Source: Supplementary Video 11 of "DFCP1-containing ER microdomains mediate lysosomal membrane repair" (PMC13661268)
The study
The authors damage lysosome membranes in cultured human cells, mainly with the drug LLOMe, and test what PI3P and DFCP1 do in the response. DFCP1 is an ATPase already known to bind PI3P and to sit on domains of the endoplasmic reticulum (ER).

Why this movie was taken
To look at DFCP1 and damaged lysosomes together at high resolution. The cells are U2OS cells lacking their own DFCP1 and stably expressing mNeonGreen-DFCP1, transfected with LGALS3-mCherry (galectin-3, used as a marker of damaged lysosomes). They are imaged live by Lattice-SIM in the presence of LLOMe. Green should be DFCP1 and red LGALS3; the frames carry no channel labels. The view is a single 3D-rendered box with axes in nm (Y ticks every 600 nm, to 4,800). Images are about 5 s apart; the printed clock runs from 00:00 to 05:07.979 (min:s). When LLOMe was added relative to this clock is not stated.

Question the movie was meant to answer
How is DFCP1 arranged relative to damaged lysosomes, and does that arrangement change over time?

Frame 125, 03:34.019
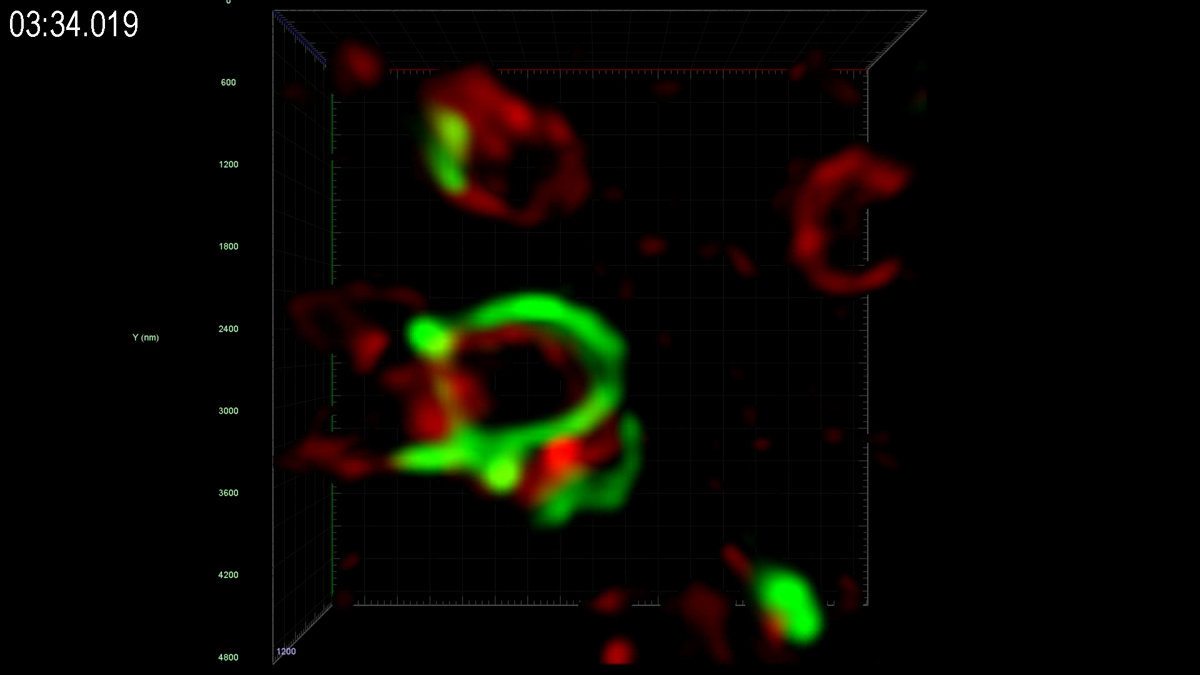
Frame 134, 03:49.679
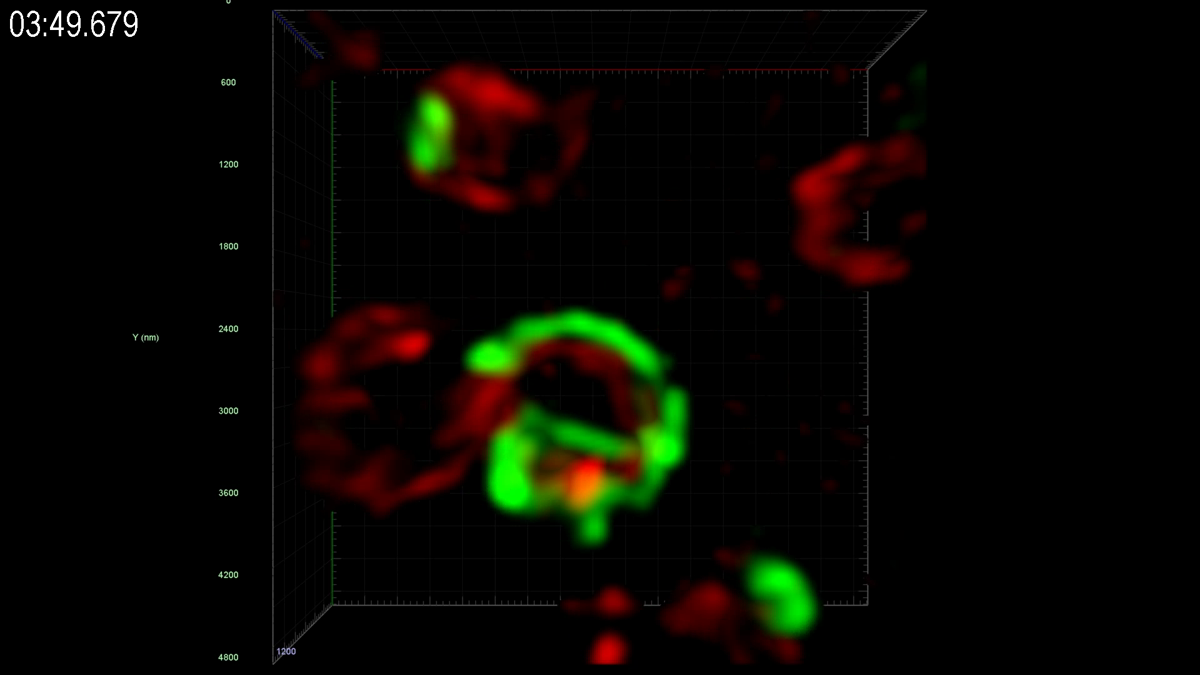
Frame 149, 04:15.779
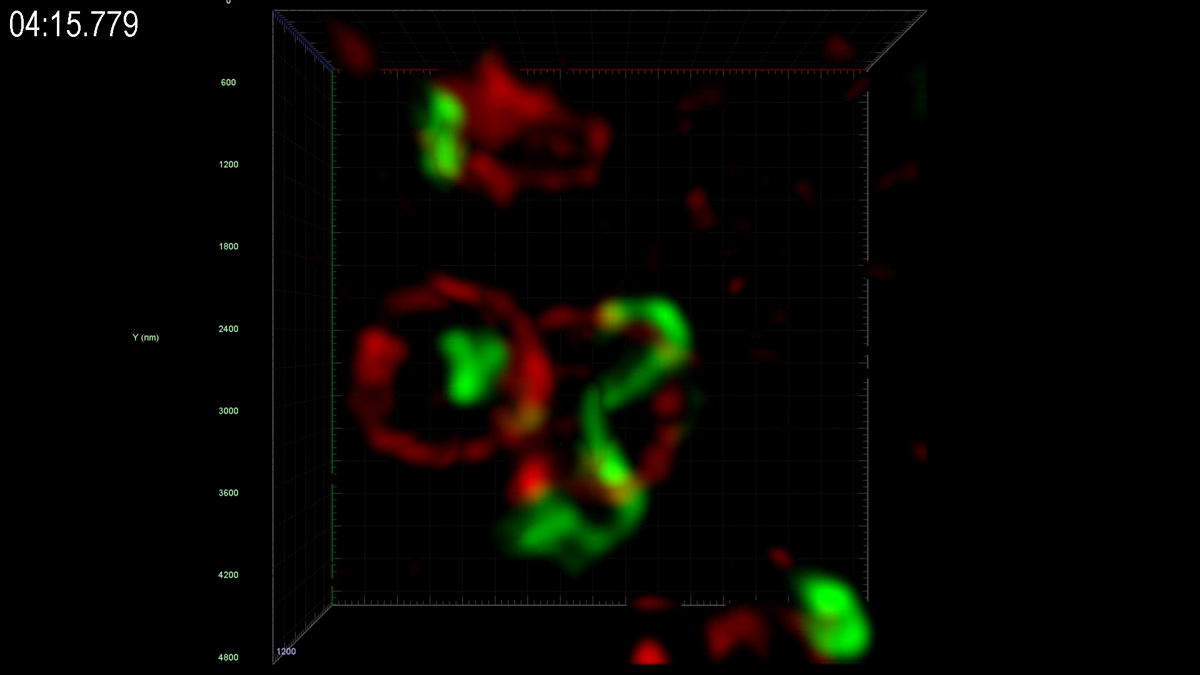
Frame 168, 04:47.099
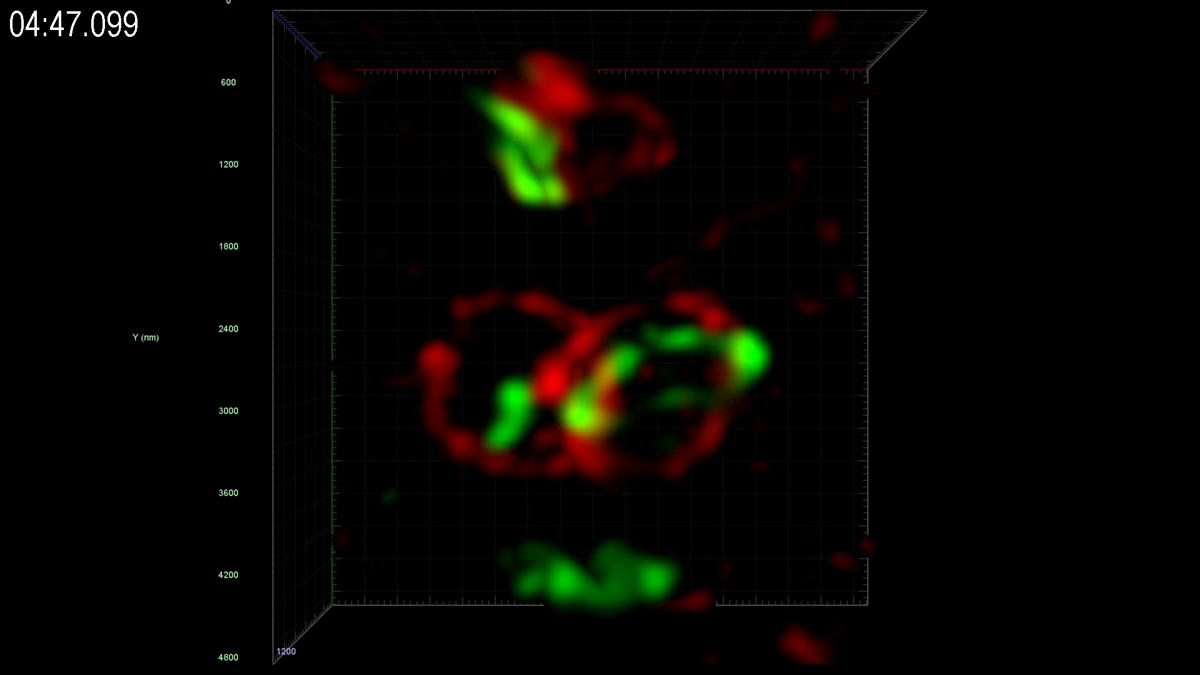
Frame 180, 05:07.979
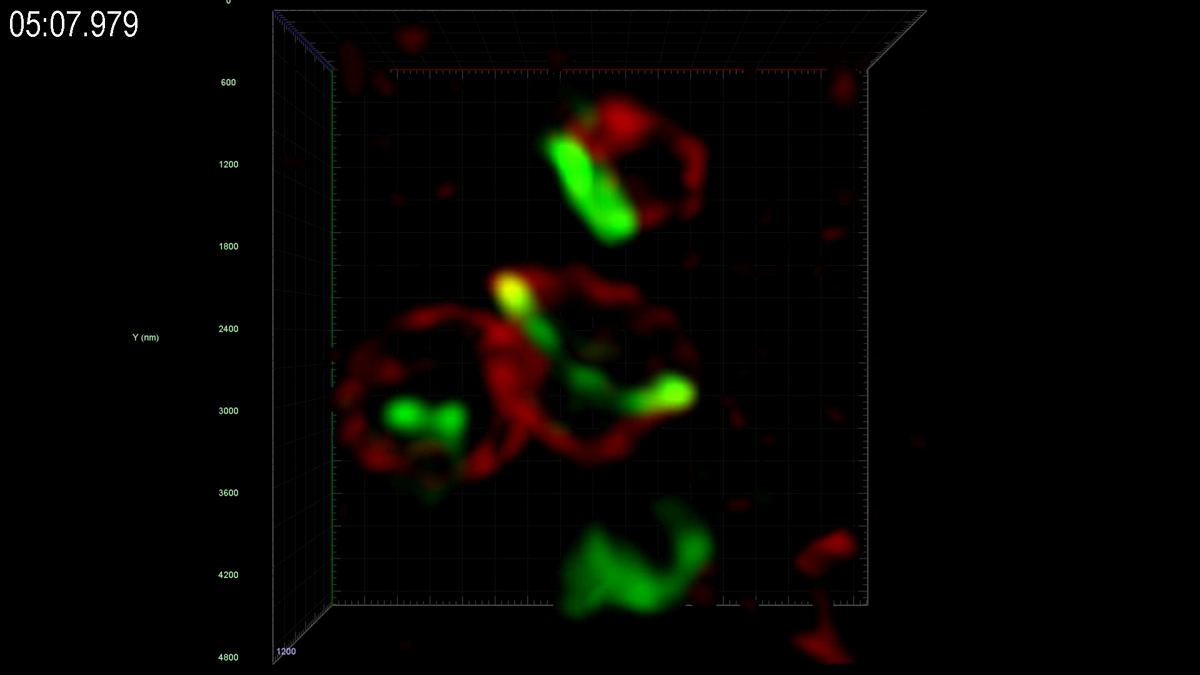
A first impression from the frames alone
The final 'strand between two bright ends' may be a whole DFCP1 hoop seen almost edge-on. Seen: at 04:31 DFCP1 forms a narrow loop about 1.4 µm long across the lysosome. By 04:47 one limb is bright and the other faint. At 04:57 a bright arch bows one way with a faint DFCP1 remnant on its open side, and at 05:07 the strand bows the opposite way. The two bright ends stay about 1.3-1.5 µm apart, close to the lysosome's own diameter, and sit on the LGALS3 rim. Inference: a thin hoop girdling a sphere, viewed nearly edge-on, would give this pattern. The ends are brightest where the hoop runs along the line of sight, the separation stays constant while the axis turns, and the bow can flip as the tilt passes edge-on. The notes read this as a strand with sticky ends. If it is a hoop, the collar was thinned or re-formed and turned, not reduced to a strand, and part of the apparent DFCP1 loss is geometric. The zigzag at 04:15 does not fit an intact hoop, so re-formation or continued remodelling would still be needed.

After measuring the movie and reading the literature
Apparent DFCP1 strand came from a narrowing loop
On one damaged lysosome, a DFCP1 strand with two glowing ends was, seconds earlier, a two-sided loop that narrowed as if turning edge-on, but the film cannot show whether the loop was still whole at the end.

Late in this movie DFCP1 on the main damaged lysosome looks like a strand between two bright ends. The first reader proposed that it is a hoop round the lysosome, seen nearly edge-on. The test that would decide this, slicing the z-stack, cannot be run on a fixed-view rendering. What follows concerns one lysosome and ten time points.

A loop did come first. Two separate limbs cross the lysosome in about half or more of the cross-sections at 8 of 10 time points (frames 153-174), against none in 5 of 5 control frames of compact DFCP1 bars and 82-100% for the earlier wide collar. The gap between limbs goes from about 64 to 33 pixels, while the length stays near 1.5 µm, the lysosome's width. The narrowing is borderline (p = 0.052) and rests largely on the last point. The bow then changes sides around frame 177, as a loop passing edge-on would do.

The end-state is less certain. At 177 no second limb separates, which fits overlap but equally fits loss; at 180 a faint one (green 32, background at most 6) appears in 3 of 11 sections. The weaker limb dims throughout and summed green falls about 28%. Modelling with the published z-sampling shows that a 0.3 µm shift of an intact hoop could hide its far limb, so dimming does not prove loss. Nor do the bright ends prove a hoop: a half-hoop gives them too. The loop has gaps and is not flat. It follows a real break-up of the collar at 137-149, so it is re-formed or reconnected.

In one other movie of four, MOESM13, a loop with a visible hole narrows to a bar with bright ends without shortening. A separate DFCP1 piece appears opposite and the bar sits at a junction between LAMP1 structures, so this supports 'loops can look like bars', not a girdle.

The source paper reports rings, cups and dynamic encirclement of parts of lysosomes; I found no passage on this sequence, and Fig. 2i could not be opened. DFCP1 rings viewed from several angles are published for omegasomes (PMC10329651).

Seen: a two-limbed loop that narrows. Inferred: depth and tilt. Untested: whether it girdles the lysosome, and what turns it. The practical point is caution: this strand is not evidence that the collar shrank to a filament, and projected DFCP1 loss here is unsafe.

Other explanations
1. Loop loses one limb and becomes a true arc or strand by 177-180. For: 0 of 11 and 3 of 11 two-limb sections, weaker limb 139 to 32, summed green -28%. Against: faint second signal at 180 well above background. About 0.35 for the last two time points. Not separable from defocus: in a model with the published sampling (5 planes, 0.36 µm), an intact hoop shifted 0.3 µm in z at tilts of 60-80 degrees shows a far limb only 0.2-0.4 of the near one, or 0.08-0.18 with alpha rendering.
2. Single strand with sticky ends throughout. Contradicted by two limbs at 8 of 10 time points; about 0.05.
3. Two limbs both on one face (flat loop or open hairpin lying on the surface). Not excluded without z; it explains the bend and gaps but not obviously the bow reversal. About 0.15-0.2 at 156-171, within which 'loop' may still be true but 'girdle' is not.
4. Rendering or motion artefact: stack depth (1.44 µm) about equals the lysosome and a two-channel stack takes about 5 s (inferred), so shape distortion and weak caps are expected. It can bend the loop but is unlikely to create two limbs at 8 time points.
5. End brightness as proof of a hoop: rejected; the centred half-hoop gives ratios 1.4-2.7 and the full hoop 1.5-4.4.

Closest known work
Nearest opened: PMC10329651 (passages). Same protein and cell line; mNG-DFCP1 omegasome rings reconstructed by SIM and shown from different angles, with mitochondrial fragments passing through rings. It differs in being starvation and mitophagy. Left as new: only the time sequence of one DFCP1 loop on an LLOMe-damaged lysosome narrowing into an apparent strand.
PMC13661268 (source, passages opened): rings, cups and partial encirclement are reported; this sequence is not, in the passages read.
PMC13328759 (passages opened): VPS13C-dependent ER contacts on damaged lysosomes; no DFCP1 hoop in the passages read.
Not opened (search text only): PMC10761139, PMC9562894, PMC11555699, on omegasome growth and constriction.

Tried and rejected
End brightness as evidence: the model shows it does not separate hoop from half-hoop. Ridge coverage at 174-180: path slipped; replaced by peak finding and cross-sections. Noise estimate in a check: contaminated by the box edge; corrected in a check. First MOESM13 measurement failed in code, redone; its filled-hole count was above zero at only a few frames (13, 17, 21, 25, 30), so that index was not used. MOESM13 as a clean repeat of a girdling hoop: withdrawn after a closer look. Claim of two limbs at all late time points: withdrawn after a check.

